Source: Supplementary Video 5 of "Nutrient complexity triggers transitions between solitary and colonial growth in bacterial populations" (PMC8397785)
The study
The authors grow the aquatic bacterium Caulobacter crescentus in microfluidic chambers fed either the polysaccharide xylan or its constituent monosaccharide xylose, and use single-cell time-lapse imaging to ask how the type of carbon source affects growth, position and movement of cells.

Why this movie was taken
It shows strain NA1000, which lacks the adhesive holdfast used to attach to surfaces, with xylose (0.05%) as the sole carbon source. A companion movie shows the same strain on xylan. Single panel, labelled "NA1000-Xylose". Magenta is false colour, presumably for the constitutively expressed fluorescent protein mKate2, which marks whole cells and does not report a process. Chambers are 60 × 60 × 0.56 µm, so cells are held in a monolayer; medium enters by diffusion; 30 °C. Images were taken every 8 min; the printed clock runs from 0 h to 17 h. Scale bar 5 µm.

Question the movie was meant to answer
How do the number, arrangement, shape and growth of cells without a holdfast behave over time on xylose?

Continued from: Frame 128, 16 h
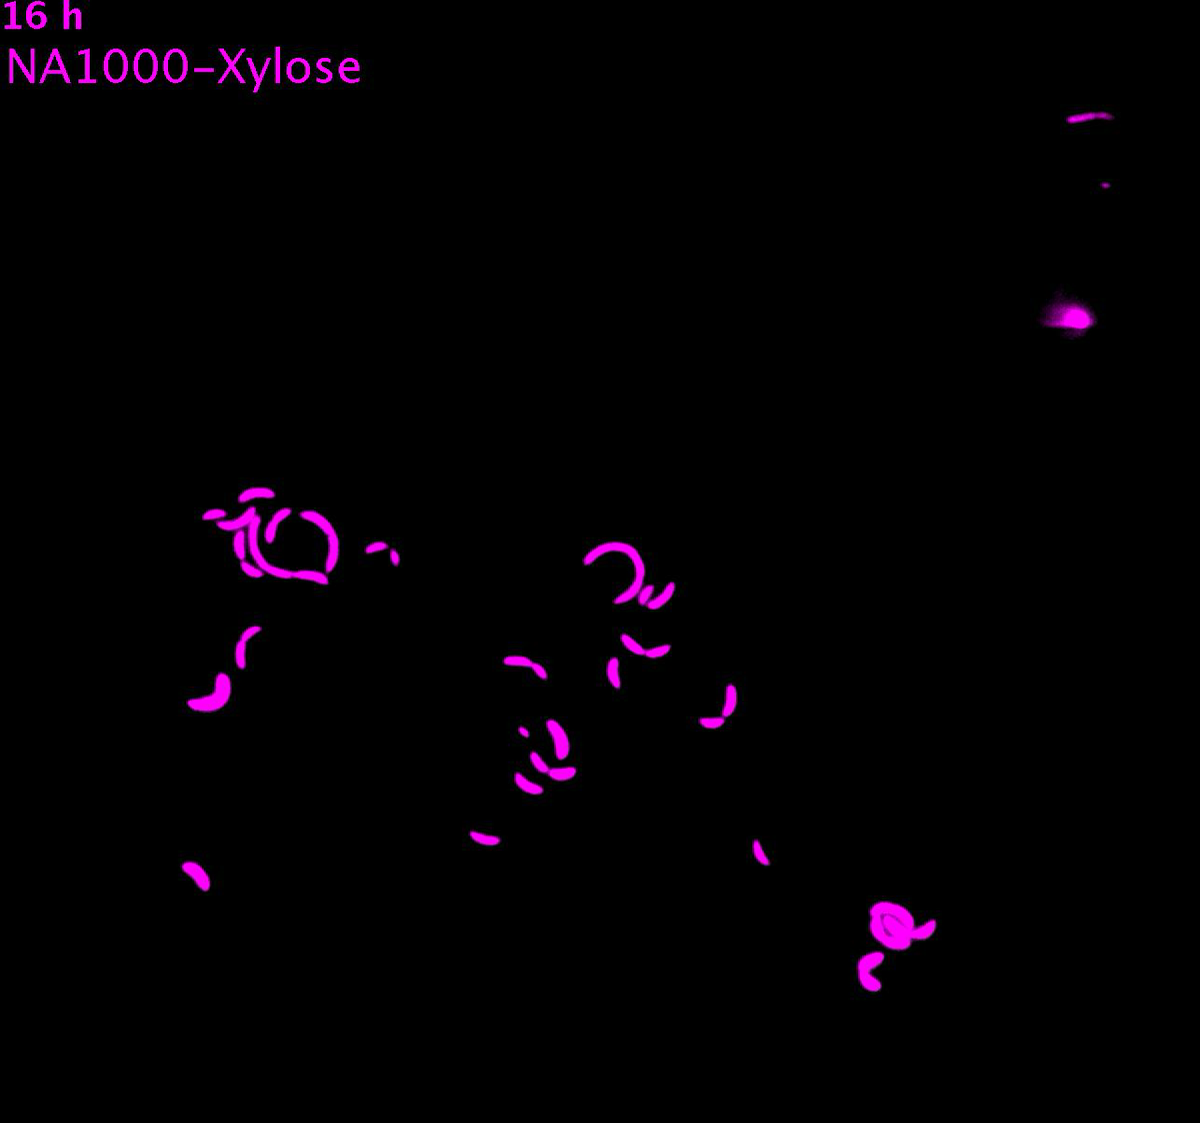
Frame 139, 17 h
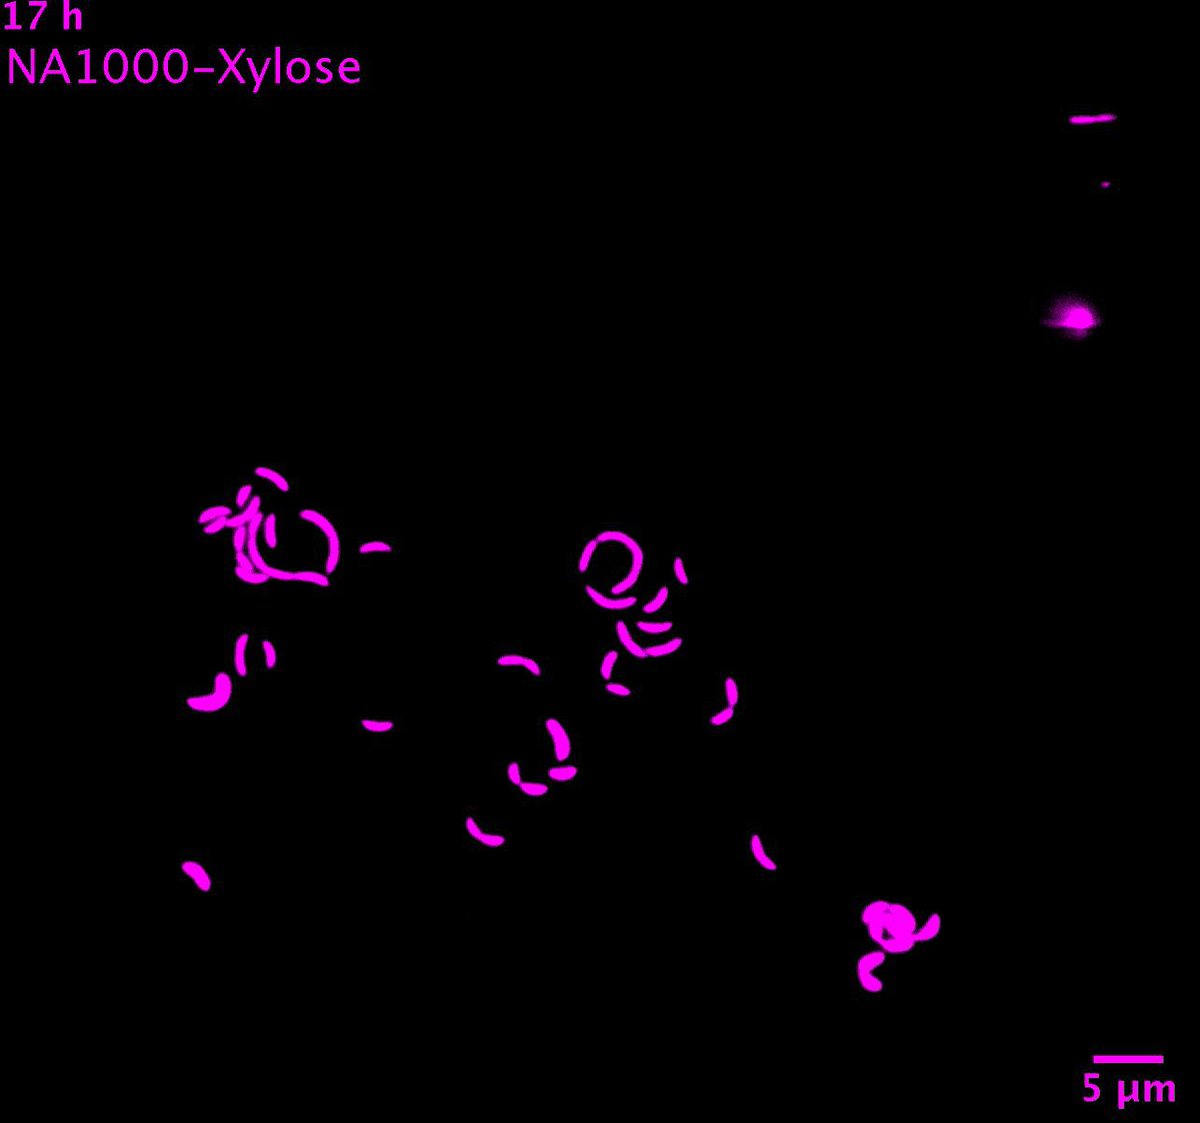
Fast division on xylose persists to the end, leaving loose local families and one tight knot rather than one cohesive colony. The displaced cell beside the mid-chamber group releases its folded half, lengthens and gains a waist again in about an hour, confirming that a cell that moved and settled can become a repeatedly dividing mother. The small cell that drifted from the lower group also lengthens where it stopped.

Daughters still differ in fate. The hook by the bent pair divides, and its daughter turns and stays alongside. The J-shaped rod sheds its lower end, which nestles below, then constricts near its other end, supporting two unseparated sisters. Other released halves vanish within minutes or after half an hour. A lone cell turns up below the side ring, then successively farther away, perhaps the ring's lost inner daughter. Missing holdfasts thus probably make retention unreliable, although only comparison with holdfast-bearing cells could show that. The lower-edge knot enlarges by roughly a quarter as its rods grow and bulge outward, and it sheds no cell visibly; tangling probably holds it.

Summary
Caulobacter imports and catabolises xylose cell by cell, so growth needs no shared digestion, and a stalked mother can cycle repeatedly, releasing swarmers. Here the population starts as about 20 scattered, often paired cells plus one dense clump. Most cells lag for 3 h or longer. The far-corner mother loses its first daughter by about 4 h and then another roughly every 95 min (individual rounds about 90 to 130 min) to the end, so lag gives way to rapid growth. Many released halves vanish within one or a few 8-min steps, probably by swimming or drifting, and from 8 to 10 h this loss nearly cancels division. From about 12 h some daughters stop, lengthen and divide, and loose local families spread by 17 h. The clump sheds cells from about 4 h and is a few blurred remnants by 12 h. Fates differ widely: some cells never visibly divide, while a thick bent cell near the lower edge lags for about 7 h, first divides soon after 10 h and keeps its descendants as a tight knot.

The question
The movie answers this partly. Cells without a holdfast clearly grow and divide on xylose, but far fewer accumulate than such short cycles could produce: the resolved number changes little between 0 and 8 h and then rises to roughly 40–45 by 17 h. Their arrangement stays mostly dispersed, with loose rings and small families (13 and 17 h), while the starting clump disintegrates (0, 5, 8 and 13 h). Shapes range from short rods to long arcs. Departure is mostly inferred, because cells usually vanish between frames; only a few are seen displaced step by step. In the study's high-speed movie on xylose, some cells swim many body lengths within seconds, so 8-min steps would miss such exits. The missing holdfast is not needed to explain the loss: in the companion movie of holdfast-bearing cells on xylose, mothers stay put, shed daughters about every 90 min, and the chamber goes only from 5 to 7 cells in 17 h. NA1000 on xylan instead builds a dense, coiled group. This points to the carbon source for daughter loss, with the holdfast perhaps anchoring mothers, but it rests on one chamber per condition.

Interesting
First, growth is strikingly uneven in shared medium. The lone cell near the chamber's lower side hardly changes in 17 h, and the bent pair nearby stays thick, while neighbours divide. This could be dormancy, damage or failure to induce xylose catabolism. The difference is clear, the cause unknown. A xylose-promoter reporter, a viability dye and a switch to rich medium would separate these.

Second, some arcs in the rings become very long, roughly 8 µm by the scale bar (13 and 17 h), and shed short cells from their ends. Division may be delayed or displaced, or unseparated sisters may form chains. NA1000 cells on xylan grow into even longer coils, so this is not special to xylose. I am confident of the length, not the cause. Membrane dye, tagged FtsZ and a stalk or pole marker would tell.

Third, a clump of cells without holdfasts was already present at the start, then came apart. The xylan chamber also starts with a clump that is gone by about 5 h, so both binding and break-up probably date from loading rather than from xylose. Surface polysaccharide, DNA or tangled stalks may have bound it, and motility or growth may have loosened it. The break-up is clear, the binder a guess. DNase, polysaccharide staining and flagellum mutants could test this.

